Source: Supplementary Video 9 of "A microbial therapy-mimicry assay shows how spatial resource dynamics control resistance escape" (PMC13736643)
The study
The authors grow colonies from single engineered budding yeast cells (Saccharomyces cerevisiae, strain yNA16) and follow resistant mutants that arise at random under different treatment schedules. "Treatment" is a shift from 30 °C to 35 °C. Unswitched cells are thermosensitive and stop dividing at 35 °C. A rare, irreversible recombinase switch makes a cell thermoresistant and changes its fluorescence from red (yEmRFP) to green (yEGFP).

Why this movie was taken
It is the no-treatment reference for the treated colonies. One colony is filmed on YPD agar by fluorescence microscopy, one frame every 30 min. The clock is hours:minutes, from 00:00 to 86:30; in this assay imaging starts about 24 h after seeding. Scale bar 1 mm. The paper's figures show sensitive cells in blue and resistant cells in yellow; this movie probably uses the same false colours, but it carries no colour key, and the agar background also looks yellow. The caption says a grey outline marks treatment state; no treatment is applied here.

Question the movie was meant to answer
Without treatment, how does the colony expand over time, and do resistant clones appear and, if so, where and how do they change?

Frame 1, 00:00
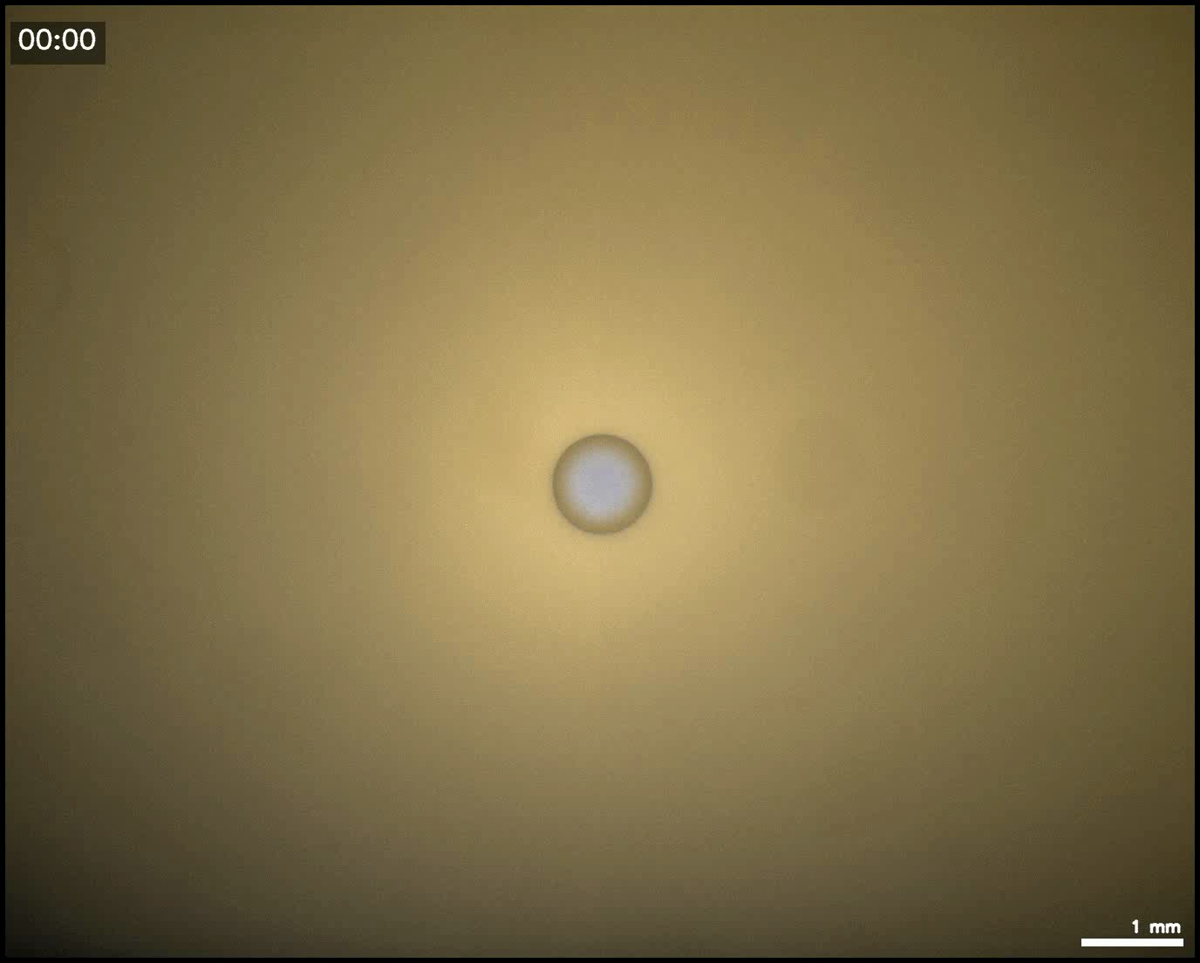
The system is a clonal colony of budding yeast that has grown from one founder cell on YPD agar. The cells are non-motile, so the colony spreads only because mother cells bud and push their daughters outward and upward. In other yeast colonies, growth soon concentrates in a well-fed band at the rim, while the crowded interior slows as glucose and other nutrients run down. Each cell carries a thermosensitive state reported by yEmRFP. A rare, irreversible recombinase event converts a cell to thermoresistance and yEGFP, and all its descendants inherit the change. Because daughters stay beside their mothers, a switched cell at the front could found an outward-widening sector, whereas one left behind the front would probably remain a small patch. No heat is applied here, so the movie tests how such clones fare when sensitive cells keep dividing too.

The colony is now about 1 mm across, which probably means 10⁵ to 10⁶ cells after roughly a day of growth. Its nearly perfect circle shows that expansion has been equal in all directions. The presumed sensitive-cell signal fills the centre and fades toward the rim, where the dome is thinner, although edge optics may contribute. No resistant clone is distinguishable, but a few switched cells would be too small to see.

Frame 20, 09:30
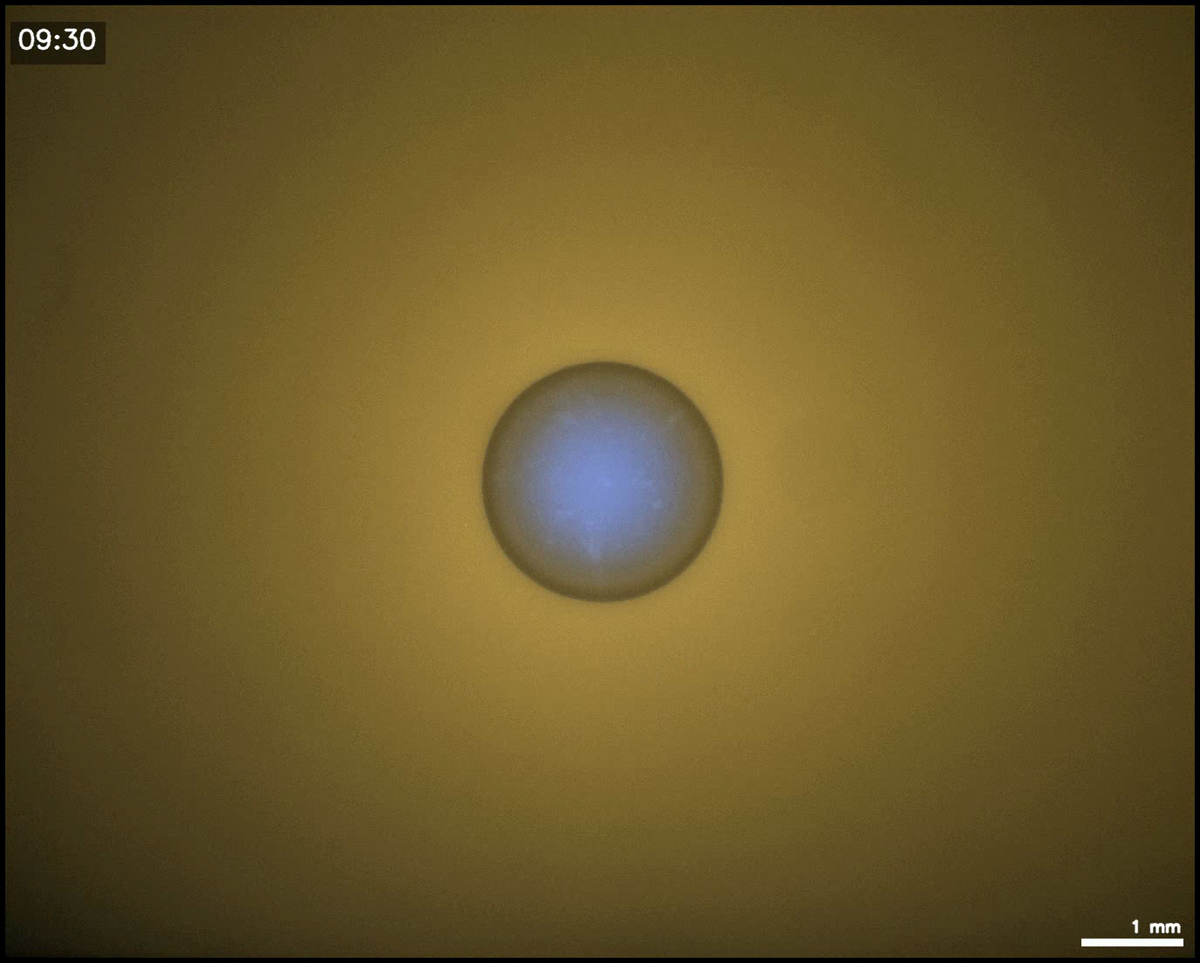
The colony front is advancing at a steady pace. The radius grew from about 0.5 to 1.2 mm at roughly 70 µm/h, with no clear speeding up or slowing. If every cell had kept doubling about every 90 minutes and spreading sideways, the front would have accelerated and the area grown far more than the observed six-fold. Constant speed therefore supports the earlier idea that cells in a rim band of fixed width drive the spread. At that doubling time the band would be roughly 150 µm wide. Interior cells may still be adding height, which this view cannot measure.

The presumed yEmRFP signal strengthens in the centre, probably because the dome thickens and stable protein accumulates, though display scaling may contribute. Faint bright flecks there match the sensitive signal, so they could be uneven expression or surface texture rather than switched cells. The front stays circular, and no resistant clone or sector is distinguishable.

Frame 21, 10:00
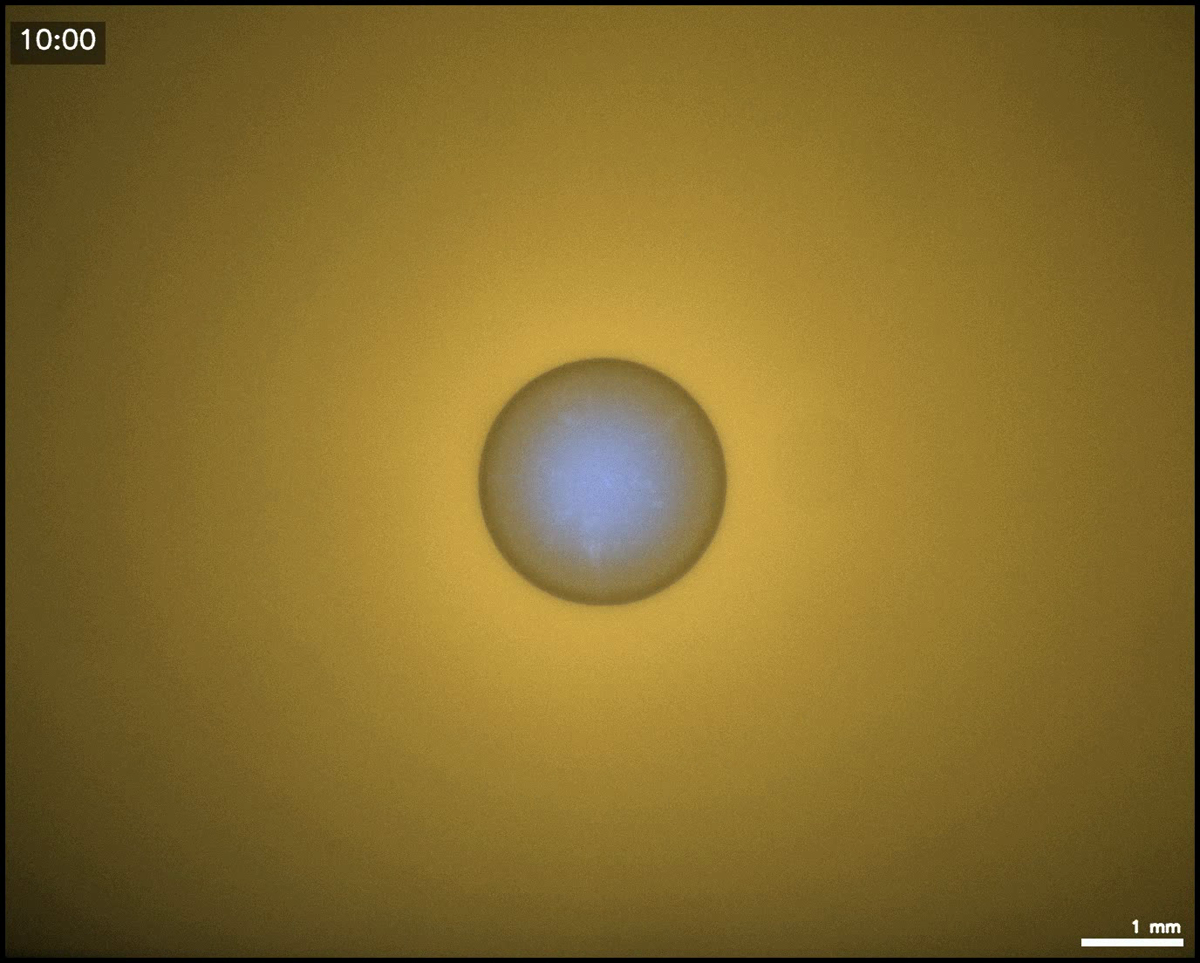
The colony keeps spreading by budding at its edge. Its radius grew by roughly 40 µm in this half hour, from about 1.18 to 1.22 mm, in line with the earlier 70 µm/h. That is only a few cell widths, added evenly all round, so cells along the whole front probably still have similar access to nutrients.

The stronger resistant-type signal is not a wave of switching. It rose within one frame across the cell-free agar as well as the colony, which points to a change in exposure or display scaling. A real switch would begin in single cells, and each would need time to make and mature yEGFP and then divide into a visible patch. The same change makes the paler centre unreliable as evidence that yEmRFP fell. The faint flecks stay in nearly the same places, as expected for non-motile cells, but the interval is too short to show whether the interior is still expanding. No resistant clone is distinguishable.

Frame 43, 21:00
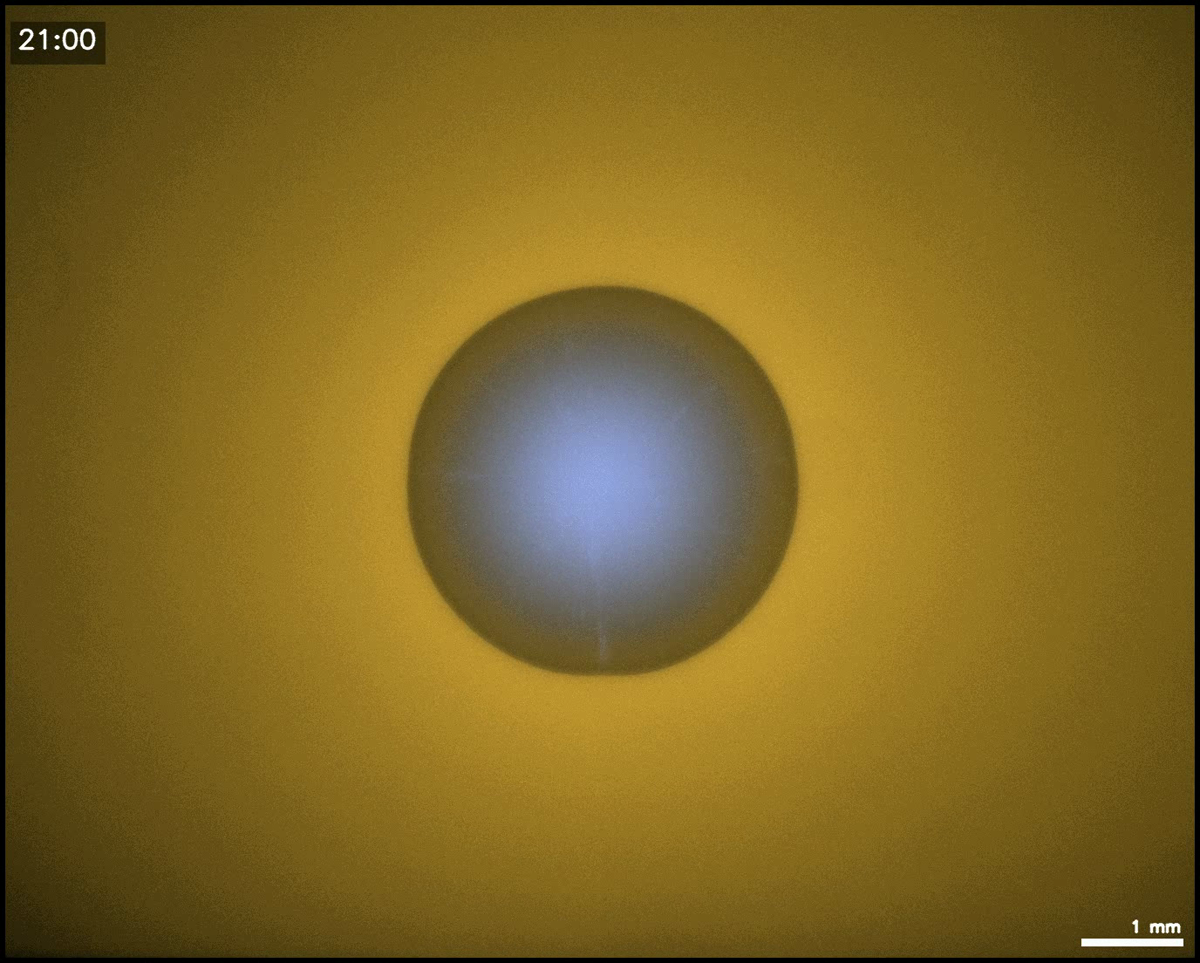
The front still carries the spread, now slightly more slowly. The radius grows from about 1.2 to 1.9 mm, at roughly 65 µm/h and nearer 60 by the end, and the area increases about 2.5-fold. Nutrient depletion and waste build-up around the larger colony could explain the slowing, but it is close to measurement error.

Faint marks in the interior stay at nearly the same distance from the centre, while a narrow streak lengthens outward from one to the rim. This fits little sideways movement in the interior, with new cells added ahead of it. The streak could be a lineage with brighter yEmRFP kept at the front, or a surface crease. The rim looks slightly flattened there, so growth may be locally slower.

The presumed yEmRFP signal broadens from the centre as older cells thicken the dome. The rim is darker than the bare agar, so its tint is not evidence of yEGFP. No resistant clone is distinguishable.

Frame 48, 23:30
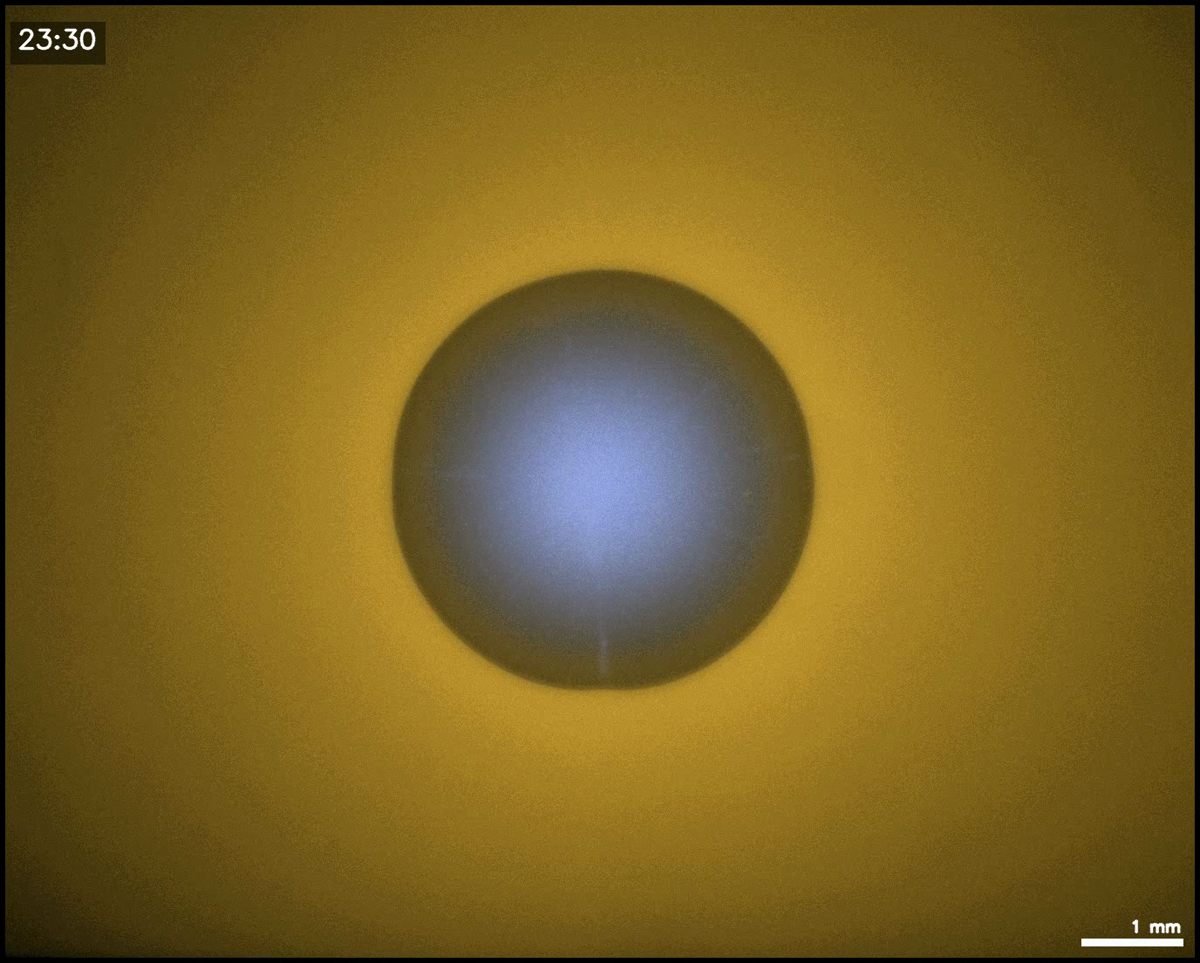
Rim growth continues to drive the spread. The radius increases from about 1.93 to 2.08 mm, roughly 60 µm/h, so the front has not slowed further and the rim cells are probably still well fed. Area rises only about 17%, in a time when freely dividing cells could more than triple in number, so most cells are either not dividing or adding height rather than spread.

The radial streak keeps lengthening with the front. Its main stretch, about 1.6 mm from the centre, stays as distinct as before, while a new stretch is laid down near 1.9 mm, just behind a flattening of the rim that now lags its neighbours by roughly 30 µm. A trail that stays where it was left and grows only at its outer end fits a narrow lineage of brighter sensitive cells that grows slightly more slowly than its neighbours. A surface crease carried along behind a slow point could look similar. The streak stays roughly 0.1 mm wide, so it shows no sign of a growth advantage. No resistant clone is distinguishable.

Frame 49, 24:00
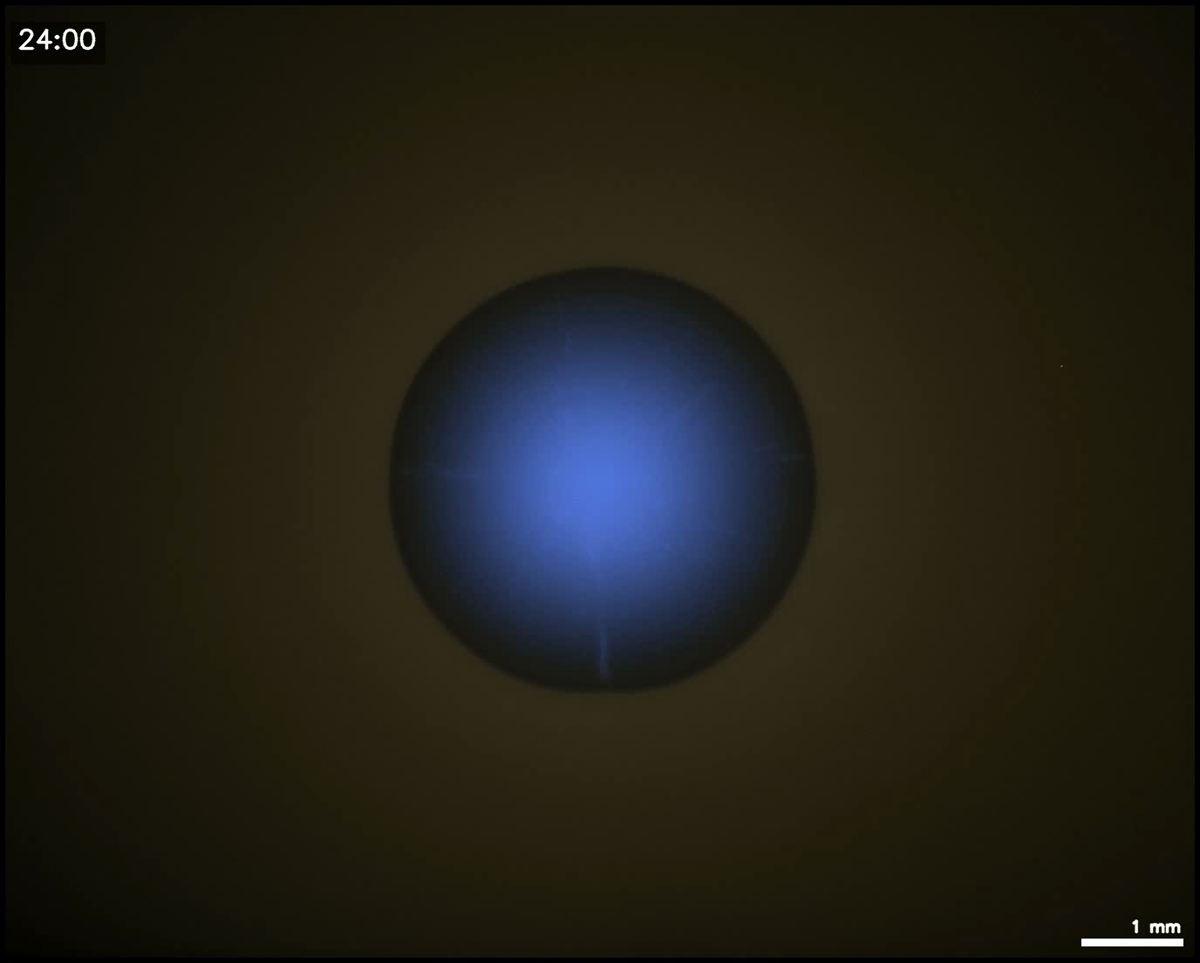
Rim cells keep budding outward at the same pace: the radius grows about 30 µm in this half hour, from 2.08 to 2.11 mm, in line with the earlier 60 µm/h. The resistant-type signal falls at once to about a quarter of its level over cell-free agar, and it falls over the colony too, while the presumed yEmRFP signal at the centre hardly changes. Only one channel's exposure or display scaling has shifted. Resistant cells could not have reverted, because the switch is irreversible, and yEGFP is normally too stable to vanish so quickly. With that haze gone, a resistant patch should stand out better against the dark rim, yet none is distinguishable. The rim also looks almost free of the sensitive signal, as expected where the layer of cells is thin.

The main streak still ends just behind the flattened rim, and a faint inner trail runs toward the centre. Fainter radial marks elsewhere also carry the presumed yEmRFP signal. They could be narrow lineages of brighter sensitive cells laid down by the advancing front, or surface creases; none widens detectably here.

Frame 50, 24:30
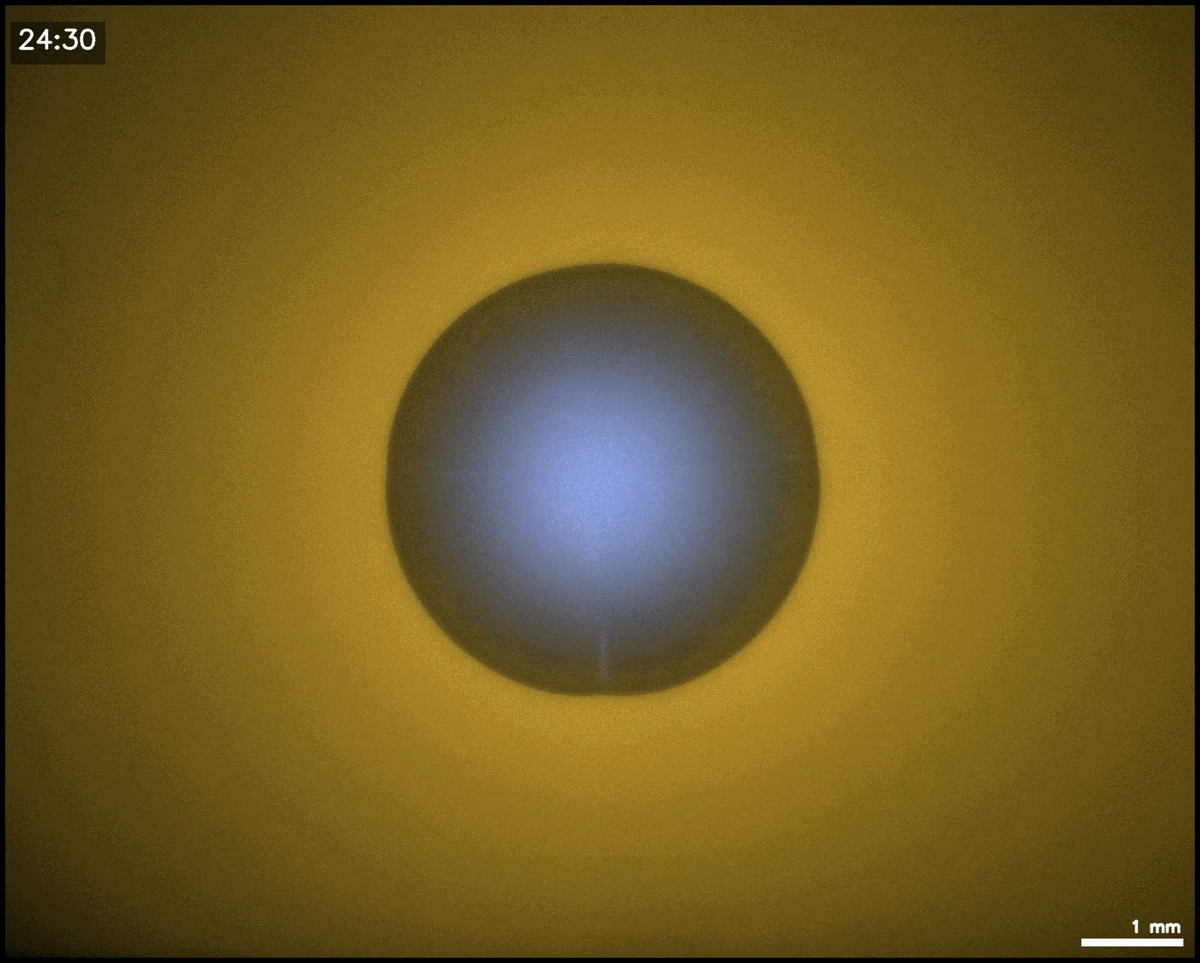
Rim cells keep pushing the front outward at the earlier pace: the radius grows by about 30 µm in this half hour, from 2.09 to 2.12 mm, evenly around the colony. That is only several cell widths, with no sign that nutrient supply has begun to limit the edge.

The resistant-type signal jumps again over agar and colony alike, undoing the last drop, so exposure or display scaling is switching back and forth while the cells' state stays the same. The colony remains darker than the surrounding medium, probably because dense cells block YPD autofluorescence and add little yEGFP of their own. A sizeable switched clone should stand out against that dark rim, and none does. The main streak still carries the presumed yEmRFP signal and ends just behind the flattened rim, without widening, which argues against a resistant lineage. The fainter radial marks are mostly lost in the haze, so their fading does not show that those cells changed.

